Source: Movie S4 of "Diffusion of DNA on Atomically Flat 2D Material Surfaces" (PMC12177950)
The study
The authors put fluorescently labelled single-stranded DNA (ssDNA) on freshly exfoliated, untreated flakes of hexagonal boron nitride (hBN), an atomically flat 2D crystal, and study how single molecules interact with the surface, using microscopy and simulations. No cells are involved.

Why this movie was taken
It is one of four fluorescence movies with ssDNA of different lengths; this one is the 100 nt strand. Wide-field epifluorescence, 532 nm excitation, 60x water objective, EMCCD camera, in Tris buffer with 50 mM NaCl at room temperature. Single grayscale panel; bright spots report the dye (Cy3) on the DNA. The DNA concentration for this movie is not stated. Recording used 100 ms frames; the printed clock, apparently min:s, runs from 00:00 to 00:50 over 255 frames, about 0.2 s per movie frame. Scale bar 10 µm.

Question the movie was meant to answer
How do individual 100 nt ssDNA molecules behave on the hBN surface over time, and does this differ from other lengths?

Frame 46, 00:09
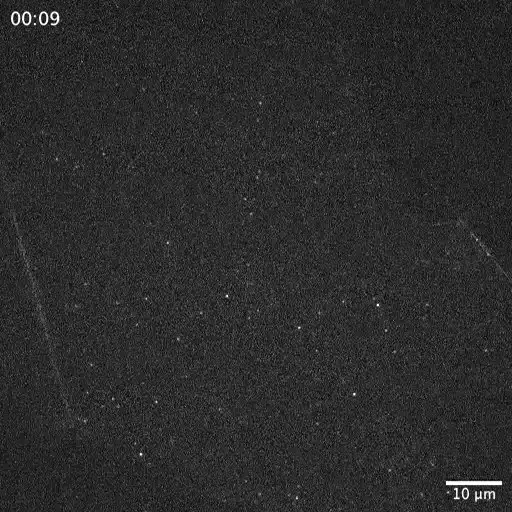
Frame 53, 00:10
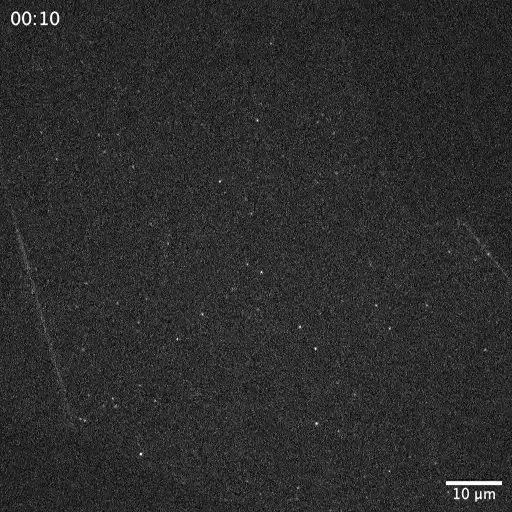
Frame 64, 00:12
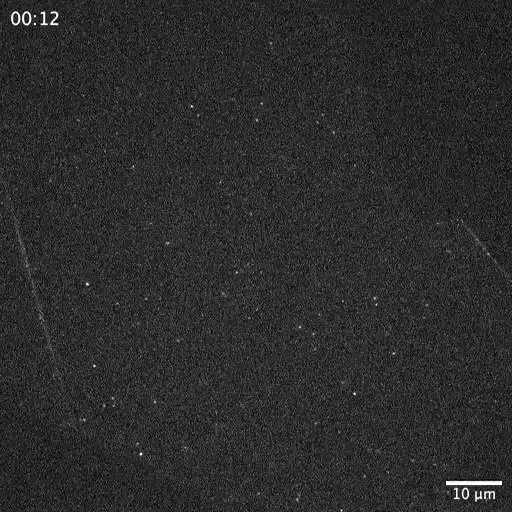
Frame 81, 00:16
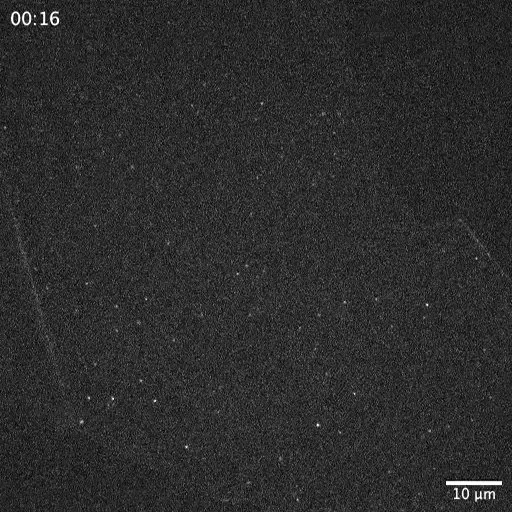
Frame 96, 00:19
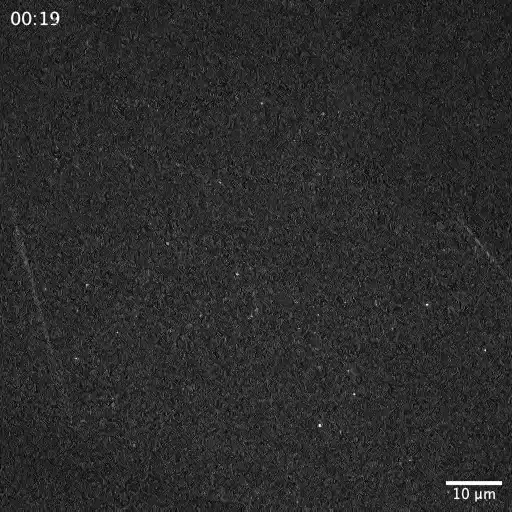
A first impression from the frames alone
A creeping strand appears to become locked at one point for the last 30 s. In sampled frames, a spot advances mostly one way in small shifts, roughly 1.5 µm in all, from about 00:09 to 00:19. It then reappears within about 0.1-0.2 µm of one point until 00:50. Other fixed sites do not share the advance, so drift is excluded. If this is one molecule, it shows a change from mobile to pinned, which argues that pinning depends on location or conformation rather than on two permanent classes of strand. A surface defect could capture the strand, or the chain could gain base contacts as it spreads flat. Identity across gaps between sampled frames is inferred.

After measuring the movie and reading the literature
A wandering DNA strand stops and stays put
One fluorescent DNA strand wanders over a flat crystal for about 19 seconds, then stops at one point for the remaining 31 seconds of the movie, a stop-and-go behaviour the authors already describe and attribute to surface defects.

What cannot be tested comes first: the movie does not image defects, no other strand stopped at this strand's stopping point, and the hold never ends. So the cause of the pinning, and whether it is reversible for this strand, stay open.

What is seen is clear. Tracking every frame shows one 100 nt strand visible from about frame 7, wandering near (382,330), moving right from frame 43, lingering near (391,326), then stepping through frames 96, 97, 98 and 99 into (394.0,326.6), where it stays until frame 255. A separate tracker and kymographs give one unbroken line. The final site was essentially dark beforehand; two one-frame signals, at frames 32 and 36, appear while the mover is elsewhere. The brightest fixed spots drift 0.35 px or less.

Before the stop the strand diffuses normally (D 0.032 µm²/s, alpha 1.09); afterwards its mean squared displacement is flat at localisation error for 31 s. One part of the description falls: the 'mostly one way' advance is within ordinary diffusion (p 0.19 net, 0.10 fastest run).

The switch is not unique. The same criterion finds 51 arrests and 32 departures among 935 tracks in four movies, against 1 in 14,025 simulated one-state tracks. By eye, about 5 of 8 arrests and 2 of 4 departures in this movie are clean; the other movies' events were not checked singly. This supports the first reader's point that mobile and pinned are not wholly permanent classes, at least for the tracks that switch. It does not show that all can. The excess of arrests over departures is unexplained.

Arrests in the 7 and 15 nt movies are awkward for a cause based on a long chain spreading flat. One 15 nt point held a spot, emptied, and held a spot again within about 0.1 px, as a surface trap would, though it is one site and perhaps one strand. This strand brightens 1.28-fold on stopping, but typical ratios are 1.01-1.12, and less blur would do the same. A local site is likely, not shown.

The source paper already says this. It names 'fast diffusion followed by stoppage' and 'long-term anchoring', plots a mobile-stationary-mobile trace in Fig 2d, attributes arrests to defects through simulation (Figs 3, 4), and plots trap times with tails of tens of seconds for 7 and 15 nt (Fig S6). What is left is a tidy 100 nt example of at least 31 s. Verdict: real, ordinary, already in the paper.

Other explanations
1. The strand changes (spreads flat, gains base contacts). The target's 1.28-fold brightening is compatible, but median pinned/mobile brightness over switching tracks is 1.12, 1.01, 1.08 and 1.02 (100, 35, 15, 7 nt; n 20, 23, 16, 19), and less motion blur, which the paper mentions, would also brighten. Arrests in the 7 and 15 nt movies argue against it as the general cause. Not excluded for this strand: 0.2.

2. Two emitters: mover vanishes as a fixed one lights. Frames 96-99 step in continuously. For: the weak signals at frames 32 and 36. 0.05.

3. Drift, stage or focus artefact: excluded by fixed spots. Below 0.01.

4. Arrest at a step edge. The paper reports stops at edges and mid-domain; no terrace map exists for this flake. Part of the local-site reading; cannot tell.

5. Residue or contamination at the point. Optically the same as a defect; about 0.1 within the local-site reading.

6. Directed creep along a guide. Not supported: p 0.10-0.19, alpha 1.09.

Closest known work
Nearest: PMC12177950 (source, opened). Same phenomenon, surface and explanation. Left as new: only a worked 100 nt example with a hold of at least 31 s; the plotted switch in Fig 2d ends after about 4 s and trap times are plotted for 7 and 15 nt only.

PMC13195644 (passages opened): ATTO647N-ssDNA on hBN; says hBN defects 'can temporarily bind DNA molecules', citing the source, and reports blinking. It concerns dye photophysics; no mobile-to-pinned track in the passages read.

PMC10533396, PMC11468151 (search openings only): emitters at the hBN surface in organic solvents; different system.

PMC6787186 (opening only): ssDNA stretching on graphene/hBN heterostructures.

The CVD-graphene immobilisation study cited by the source was not found in the open set.

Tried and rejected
Directed creep: tested against 5,000 Brownian paths, not significant.

Brightness jump as a sign of conformational change: median ratios near 1 at all lengths.

Site reuse by non-overlapping pinned segments within 1 px: 14, 42, 30, 12 pairs against 0.07-0.5 for shuffled positions. It cannot separate a blinking resident from a new arrival, so it is not used. The strict walk-in test gave 2, 0, 0, 1 cases, all starting about 4 px away within 7 frames of the earlier hold. It missed the 15 nt site, whose second track started near the site, so it is not a sensitive test.

Arrests outnumber departures, 51 to 32. This was not explained; it could reflect slow settling or tracking bias, and it goes against a simple balanced exchange.

The one-state null tests chance and localisation error, not mislinking in crowded movies.

